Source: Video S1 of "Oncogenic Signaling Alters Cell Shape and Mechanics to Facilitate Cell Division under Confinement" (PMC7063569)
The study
The authors use MCF10A cells, a non-transformed human epithelial line, to ask whether switching on a single oncogene, Ras V12, affects cell shape and mechanics when cells divide. In the ER-hRas V12 line, Ras V12 is fused to the estrogen receptor and is activated by adding 4-OH-tamoxifen.

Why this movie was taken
It is the uninduced control, treated with ethanol only, for comparison with Ras-activated and MEK inhibitor-treated cells. The same field is shown twice: phase contrast on the left, fluorescence on the right. The fluorescence is LifeAct-GFP (printed as "LiveAct-GFP"), which labels actin filaments. Cells were plated at low density on fibronectin-coated glass. The printed clock is in minutes and runs from 0 to 120 over 25 frames, about 5 min apart. Scale bar 10 µm.

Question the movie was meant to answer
How do the outline of the cell and its actin change over time as an uninduced cell goes through mitosis?

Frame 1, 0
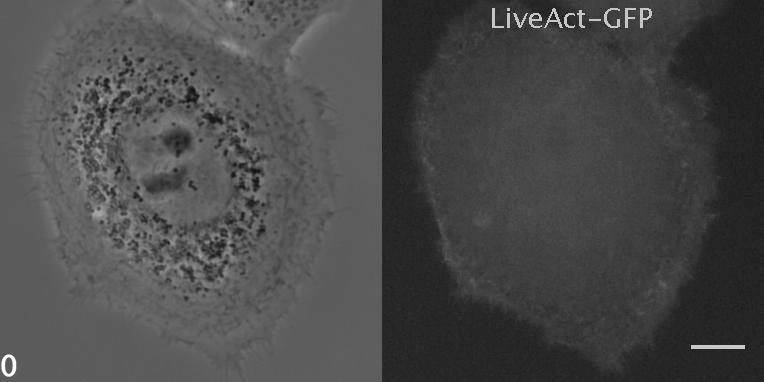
This MCF10A epithelial cell is still in interphase, probably late G2 given that the movie was made to follow mitosis. Its nucleus is intact, with a faint smooth boundary and two large, phase-dark nucleoli, which normally disassemble during prophase. Granular organelles, probably lysosomes, lipid droplets and mitochondria, crowd around the nucleus and leave a thin organelle-poor margin.

The cell is flat and spread, roughly 57 µm wide and about 65 µm long, and it touches a neighbour on one side. Integrins bound to fibronectin normally hold such a margin down, while actin polymerisation pushes it outward. LifeAct-GFP, which binds actin filaments, is dim and diffuse here, only slightly enriched along the ruffled, spiky edge. No strong stress fibres or continuous bright cortex can be seen, though the weak signal may hide fine filaments.

In other animal cells, mitotic entry dismantles most adhesions, and Cdk1 and Ect2-RhoA signalling build a contractile actomyosin cortex (PMC3763371). Cortical tension and osmotic pressure then round the cell, giving the spindle room. After anaphase, an actomyosin ring divides the cell and the daughters respread. Ras-ERK signalling may alter this programme. With Ras V12 presumably uninduced, this cell should provide the baseline for how far and how fast rounding goes.

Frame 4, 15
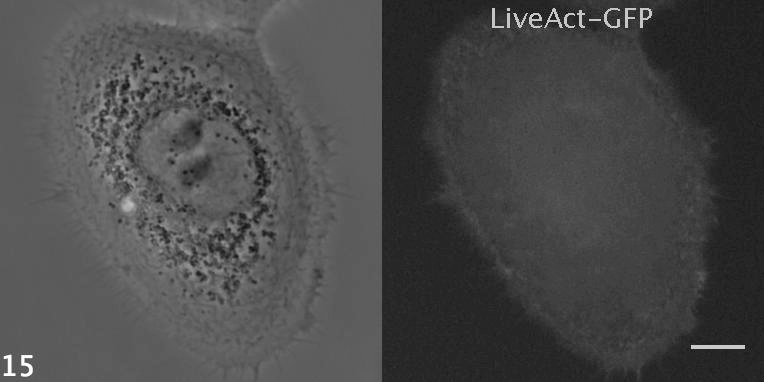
The cell is pulling in parts of its margin while its nucleus stays intact, which fits late G2 or early prophase. Its footprint is only about a tenth smaller than at the start, and the outline goes from broad and angular to a narrower oval. Most of this comes from loss of the corner away from the neighbour, and fine spikes project beyond the edge. Some are probably retraction fibres, membrane threads still tethered to fibronectin where the margin withdrew, though filopodia look similar. In HeLa cells, inhibition of Cdk1 in G2 shrinks adhesions before mitosis, but over several hours (PMC6122981), and ordinary edge remodelling could explain a change this modest.

Inside, one nucleolus has lost roughly a quarter of its contrast and spread slightly, while the other is about as dark as before but has turned; they stay 7-8 µm apart and the nuclear boundary remains smooth. Nucleolar disassembly may be starting, but nuclear rotation or a focus shift could contribute, and condensed chromosomes are not visible.

LifeAct-GFP remains diffuse with a faint, patchy edge, so no strong contractile cortex has formed. The cell is still flat, and true rounding has not begun.

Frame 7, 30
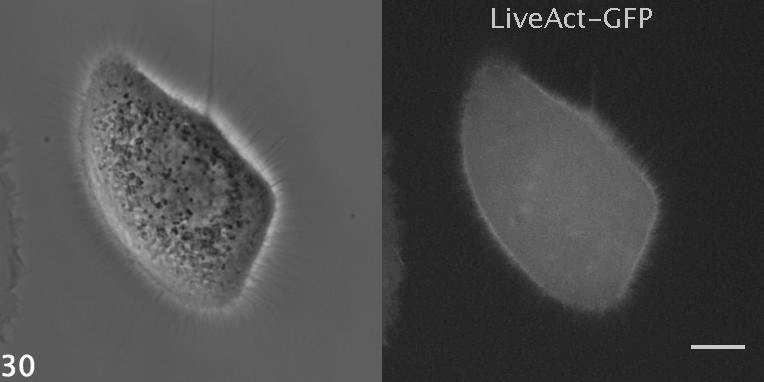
The cell has now entered mitosis, and its rounding starts before the nuclear envelope is lost and then accelerates. Between 15 and 20 the margin beside the neighbour pulls away and opens a smooth, concave gap, and by 25 only one thin strand still joins the two cells. The footprint falls from about 2,650 µm² at 15 to 2,400 at 20, 2,000 at 25 and 1,100-1,300 at 30, so about half of this loss comes in the last five minutes. The nucleoli fade by clock 20 and are faint at 25. By 30 the nuclear outline is gone and granules are scattered across the former nuclear area, so the envelope has probably broken down since 25, putting the cell near prometaphase, though chromosomes cannot be resolved. An early start fits other cells, where Ect2 leaves the nucleus in prophase and activates RhoA (PMC3763371).

The margin withdraws on all sides, leaving a fringe of fine threads. This supports the earlier reading of retraction fibres, which normally stay anchored by integrins to fibronectin. The neighbour strand is LifeAct-positive.

LifeAct-GFP now marks a thin, nearly continuous cortex, as expected for contractile actomyosin. The interior brightens while the cell's summed signal does not rise, so it probably reflects a thicker cell rather than more filaments. The outline is still almond-shaped and angular, probably because the remaining attachments resist cortical tension.

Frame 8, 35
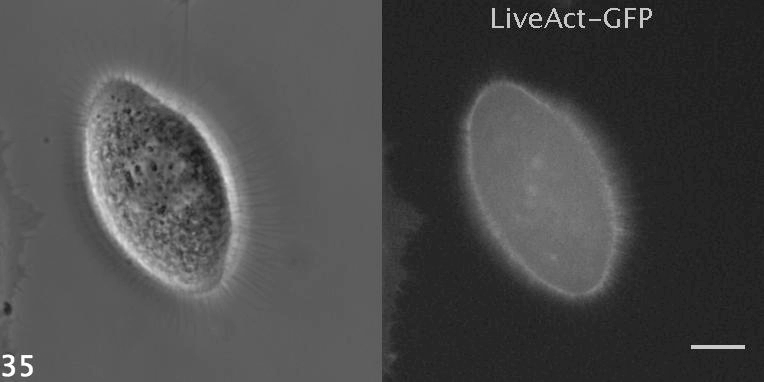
The cell keeps rounding, and its outline changes from an angular almond to a smooth oval. The corner facing away from the left-hand cell is pulled in by about 8 µm in five minutes, leaving the longest retraction fibres in its wake, while the long axis shortens from roughly 50 to 43 µm. Loss of that corner supports the earlier idea that a local attachment was holding the angle out. Cortical tension has probably now overcome it, with the fibres still tethering the cell to fibronectin.

LifeAct-GFP traces a more even rim, consistent with a maturing actomyosin cortex. Its interior signal also rises, again probably because the cell is thicker, as the stronger phase halo suggests. The strand toward the neighbour is only faintly visible in phase and no longer detectable with LifeAct.

Organelles thin out at the cell centre, leaving a paler zone with a few dark granules. A forming spindle may be excluding them, but neither spindle nor chromosomes can be identified. The cell remains elongated, so rounding is incomplete.

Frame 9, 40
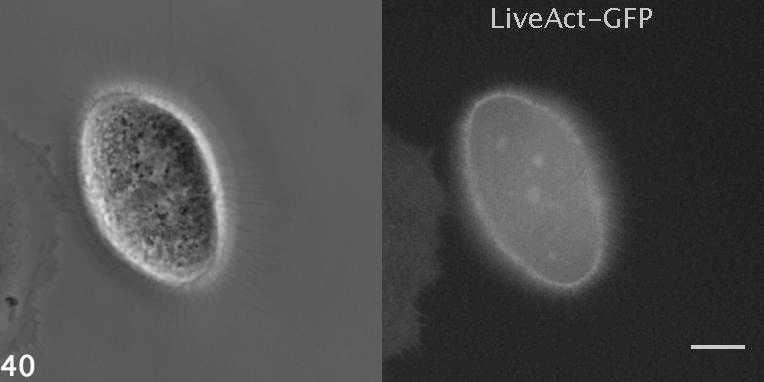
The cell is still rounding, but more slowly and mainly along its length. Its long axis shortens from about 43 to 40 µm while its width stays near 23 µm, and the pointed end toward the thin neighbour strand becomes blunt. Cortical tension is probably smoothing out the regions of highest curvature, while retraction fibres around the margin still tether the cell to fibronectin.

LifeAct-GFP marks a thin, continuous rim of similar strength around the ends and sides, so the actin cortex shows no polar or equatorial bias. A few interior puncta, also seen at clock 35, could be actin on vesicles or small clusters; their identity is unclear.

The organelle-poor centre persists and its larger dark granules stand out less, consistent with continued spindle assembly, but no metaphase plate can be identified.

The left-hand cell extends a broad LifeAct-positive lamella by roughly 5 µm toward the dividing cell, probably by actin polymerisation into space left by the retracting margin.

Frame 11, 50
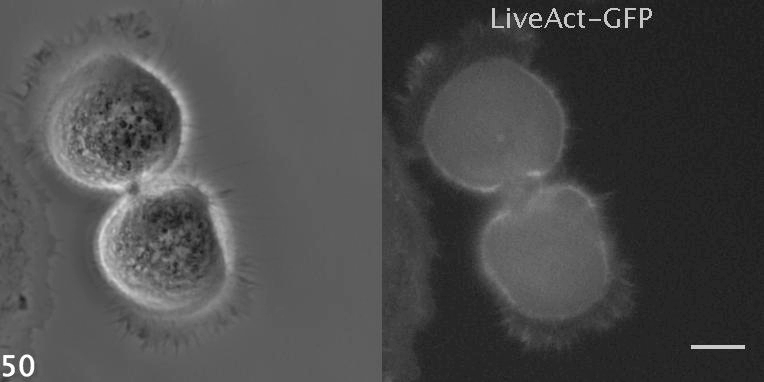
The cell has gone through anaphase and almost cleaved in two. It is still an unfurrowed oval at clock 45, so visible furrowing falls in the last five minutes. It therefore never became fully round before dividing, and it splits across its long axis, which suggests the spindle lay along it. Two similar-sized daughters, about 25 µm across, are joined by a neck roughly 5-8 µm wide, whose edges are not in sharp focus, and pole-to-pole length grows from about 40 to 50 µm.

LifeAct-GFP is now strongest in short arcs beside the neck and no brighter than the interior at the upper daughter's outer pole, so the formerly even cortex has become polarised. In other cells, the central spindle activates RhoA through Ect2 at the equator (PMC3763371), assembling the actomyosin ring that probably drove this furrow.

Both far poles already extend ruffled, LifeAct-positive lamellae with spiky edges, so respreading begins before separation is complete. Rac-Arp2/3 actin assembly probably pushes them outward, perhaps guided over the old footprint by retraction fibres, as described for other dividing MCF10A cells (PMC7614879).

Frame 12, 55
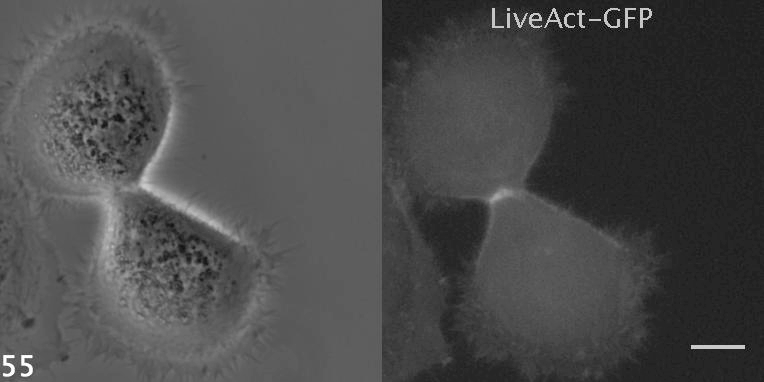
The two daughters are respreading quickly while staying joined, so the mitotic cortex is giving way to interphase-style adhesion and protrusion. The lamellae that had started at the far poles now run around most of each outer margin as a spiky, ruffled LifeAct-positive fringe, and both bodies broaden from about 25 to 30 µm or more. Interior LifeAct-GFP dims and the outer phase halo weakens, as expected if the cells are flattening. The upper daughter now reaches the left-hand neighbour.

The side of each daughter facing its sister behaves differently. It has little fringe, and its curved edges have become nearly straight, thinly LifeAct-lined margins that converge on the junction. Outward spreading is probably pulling these edges taut.

The arcs beside the neck have been replaced by one bright LifeAct band about 6 µm long, strongest at one end. It could be the remnant of the contractile ring, a new contact between the sisters, or both. No midbody can be resolved, so abscission cannot be judged.

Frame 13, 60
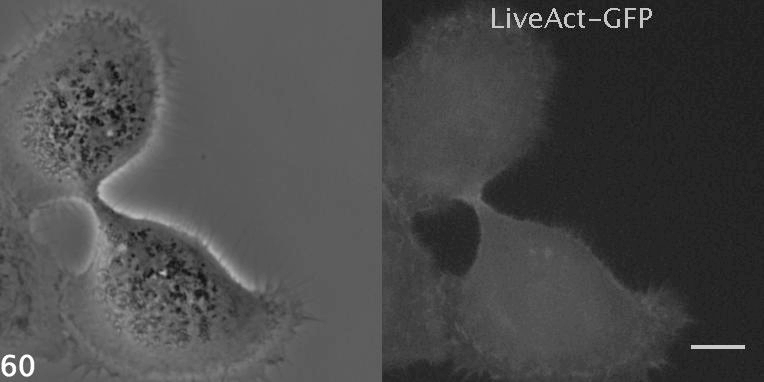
The daughters keep respreading and pull the bridge between them thinner, while the actin concentrated there disperses. The bright LifeAct band seen at clock 55 is gone, leaving only a faint rim, and the junction narrows from about 6 to 3 µm. This fits a contractile-ring remnant disassembling as RhoA activity falls, and weakens the idea of a stable new sister contact. No midbody is resolved, so the sisters may still share cytoplasm.

The outer side of the junction shifts about 8 µm toward the left-hand cell, and the upper daughter's organelles move the same way. Adhesion and traction on that side are probably pulling the pair over.

Both daughters now meet that neighbour, enclosing an oval cell-free gap with smooth, curved free edges, as expected for margins under tension between adhesions. The lower daughter also extends a spiky LifeAct-positive lamella by about 5 µm at its far corner, so its spreading is becoming directional. The nuclei cannot be distinguished among the granules.

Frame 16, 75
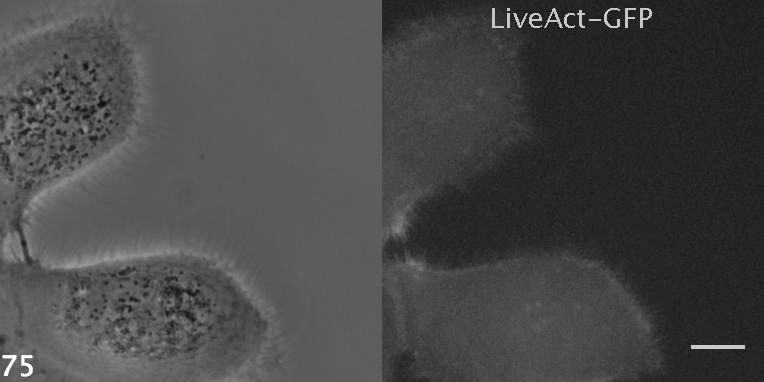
The daughters are now moving apart, drawing their junction out into a true intercellular bridge, so cytokinesis has reached its late stage without visible abscission. Their organelle masses separate from about 31 to 36 µm, mainly because the lower daughter moves away. The neck narrows from about 3 to 1 µm and lengthens to roughly 8 µm. It is phase-dark, probably from packed central-spindle microtubules; a slightly darker spot midway may be the midbody.

From clock 65, LifeAct brightens in spiky patches where the bridge enters each daughter, while the bridge itself stays weak. Local ruffling or contraction could produce the patches. In other cells, actin must be cleared from the bridge before ESCRT-III can cut it (PMC5331220), but a strand this thin would look dim anyway.

The facing margins withdraw by several micrometres and leave fine threads, probably retraction fibres. The bridge moves about 13 µm toward the neighbour over a fixed substrate. Cell margins spread into the enclosed gap, which shrinks from about 70 µm² at 60 to 10 µm² at 70; at 75 it is cut by the field edge, so its full size is unknown. The lower daughter's corner lamella retracts, re-extends and retracts again, so its directional spreading did not persist.

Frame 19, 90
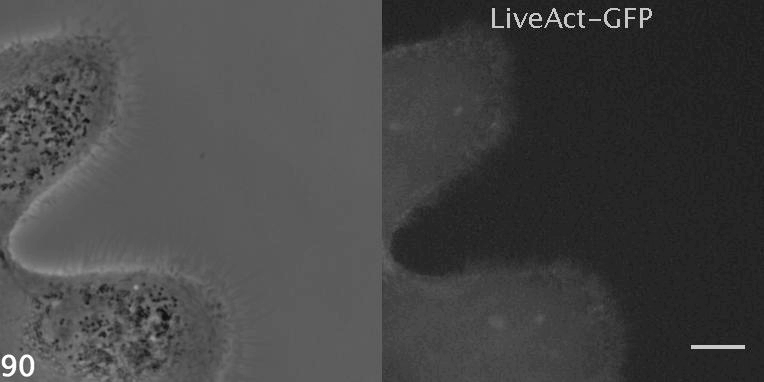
The daughters move toward the left-hand neighbour, and their margins close over the bridge region. Up to clock 85 the bridge persists as a thin, phase-dark strand with a distinct darker swelling midway, which strengthens the midbody reading, and some cell-free space still shows beyond it. By 90 it has reached the field edge, where only a dark trace remains, so abscission still cannot be judged.

In its place, a smooth, concave free edge with a weak LifeAct-GFP rim links the daughters. Their lamellae have probably met beside the bridge, or the neighbour's has filled in; tension between adhesions would explain the curve. The spiky LifeAct patch on the lower daughter stays bright to 80 and then dims. The upper one also weakens, but it reaches the field edge at 80, so its timing is less certain. Neither grows into a bright sister junction in view.

The lower daughter's far margin withdraws about 6-8 µm and the upper's about 3 µm, leaving fine threads that are probably retraction fibres. The lower daughter's pointed end becomes blunt and its LifeAct-rich edge dims, consistent with a trailing edge detaching from fibronectin.

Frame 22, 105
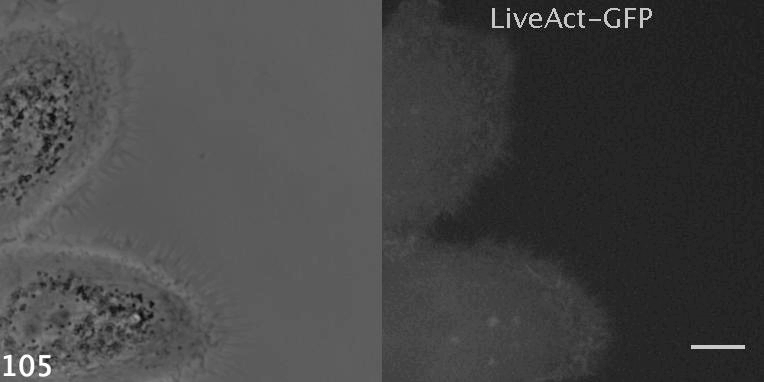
The daughters are spreading into the space between them, so the smooth arc linking them at clock 90 becomes a narrow notch. This happens in steps: LifeAct-positive ruffles advance by 95 and partly withdraw by 100. By 105 both facing margins bulge outward and the apex of the notch moves about 8 µm outward. Branched actin assembly is probably overcoming edge tension and bringing the sisters into closer contact, but no bright LifeAct junction forms. The bridge is no longer traceable, so abscission remains unjudged.

The lower daughter's organelles move about 5 µm toward the neighbour while its far end tapers and withdraws only 2-3 µm, so its retraction has slowed. The upper daughter's organelles draw back less, by up to 3 µm at their outer border, while its outer margin barely shifts, leaving a slightly wider, thin organelle-poor lamella. The weakening phase halo supports continued flattening.

Inside the lower daughter, an oval clearing with one or two dark bodies becomes clearer, probably a re-formed nucleus with nucleoli, as expected on entering G1.

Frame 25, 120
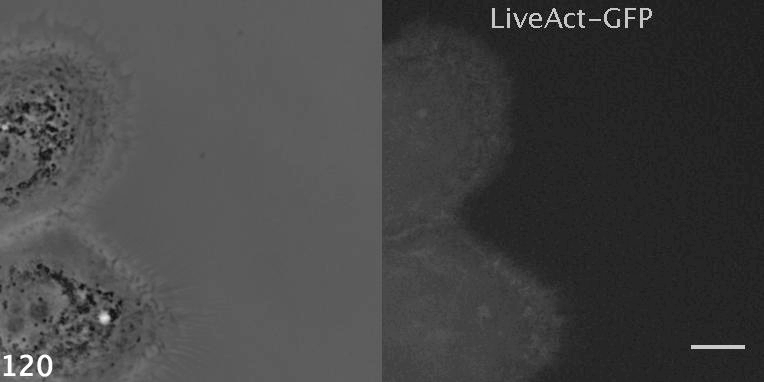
The sisters are zipping together along their facing edges. The lower daughter pushes a spiky lamella toward its sister at 110, while the upper margin beside the notch is still a smooth concave edge. By 115 they meet, and by 120 the notch is an open V with its apex about 5 µm farther out. Faint LifeAct lines now run along the contact, perhaps early junctional actin or just overlapping lamella edges; E-cadherin would be needed to tell.

The lower daughter's far end now withdraws faster, about 2-3 µm every five minutes, leaving long retraction fibres. Its organelles keep moving toward the neighbour, by about 5 µm, suggesting whole-cell migration with rear retraction. The upper daughter's outer edge advances about 3 µm by 115, then returns.

The lower daughter's clear nucleus with two nucleoli supports G1 entry. This control therefore rounded incompletely, furrowed between 45 and 50, then respread with weak LifeAct edges; abscission was never resolved.

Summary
This MCF10A cell dismantled a flat, adherent shape, divided under an actin cortex and rebuilt two spread cells. It began broad (about 57 by 65 µm) with an intact nucleus and weak, diffuse LifeAct-GFP. By 15 min parts of the margin had withdrawn. Between 15 and 25 min it pulled away from a neighbour down to one strand, while the nucleoli faded and the nuclear outline was still visible; by 30 min that outline was gone. Rounding therefore began before the probable envelope breakdown. The cell then narrowed to an oval of about 40 by 23 µm by 40 min, covering roughly a quarter to a third of its starting area, tethered by probable retraction fibres and rimmed by a thin, even LifeAct cortex. In other cells, RhoA-driven actomyosin tension and osmotic pressure do this work.

Furrowing began after 45 min and was nearly complete at 50, splitting the oval across its long axis, with LifeAct strongest beside the neck. Ruffled lamellae were already growing at the poles. The daughters flattened from 55 min, drew out a bridge by 75 and moved toward a neighbour. They met along their facing edges by 115-120 min, when a nucleus with nucleoli was clear in the lower daughter.

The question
The outline goes from broad and flat (0) to a smooth oval (35-45) that never becomes circular, with an aspect ratio of about 1.7 at 40 min. About half of the area lost between 15 and 30 min goes in the last five minutes. The oval then becomes two lobes (50), two spread cells on a bridge (55-75) and a rejoined pair (120). LifeAct-GFP goes from diffuse with a weak, ruffled edge, to an even cortical rim (30-40), to the cleavage site (50-55), then to spiky lamellae. The cell's summed LifeAct signal does not rise as it rounds, so the brighter interior at 30-45 probably reflects thickness. The movie answers clearly for outline and partly for actin, because cell thickness alters widefield brightness and the chromosomes are unseen. One cell cannot set the control average, and without the Ras-activated or MEK-inhibited cells it says nothing about Ras effects.

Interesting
First, the poles protrude at 50 min, before the furrow closes, so relaxation and spreading seem to overlap cytokinesis. Retraction fibres may supply ready adhesion sites for this; in other control MCF10A cells, daughters respread into the mother's shape, which is linked to these fibres (PMC7614879). I am sure of the timing but not the cause. Imaging Rac and RhoA biosensors, or cutting the fibres with a laser, would test it.

Second, the daughters pull on their bridge while LifeAct patches flare at its ends (65-80) and then fade, although the upper one is clipped by the field edge from 80. The patches could be ruffles or contractile anchors resisting traction. My confidence is moderate for traction and low for the patches' role. Traction force microscopy with myosin, tubulin and CHMP4B markers would test this and time abscission.

Third, a phase-bright vesicle at 0 min lies near a faint LifeAct ring, and another near LifeAct signal in the lower daughter at 120. The first vesicle persists to 25 min, but its ring is no longer clear after 5. These may be macropinosomes, which matters because Ras stimulates macropinocytosis in other cells. My confidence is low; fluorescent dextran uptake with and without tamoxifen would test it.

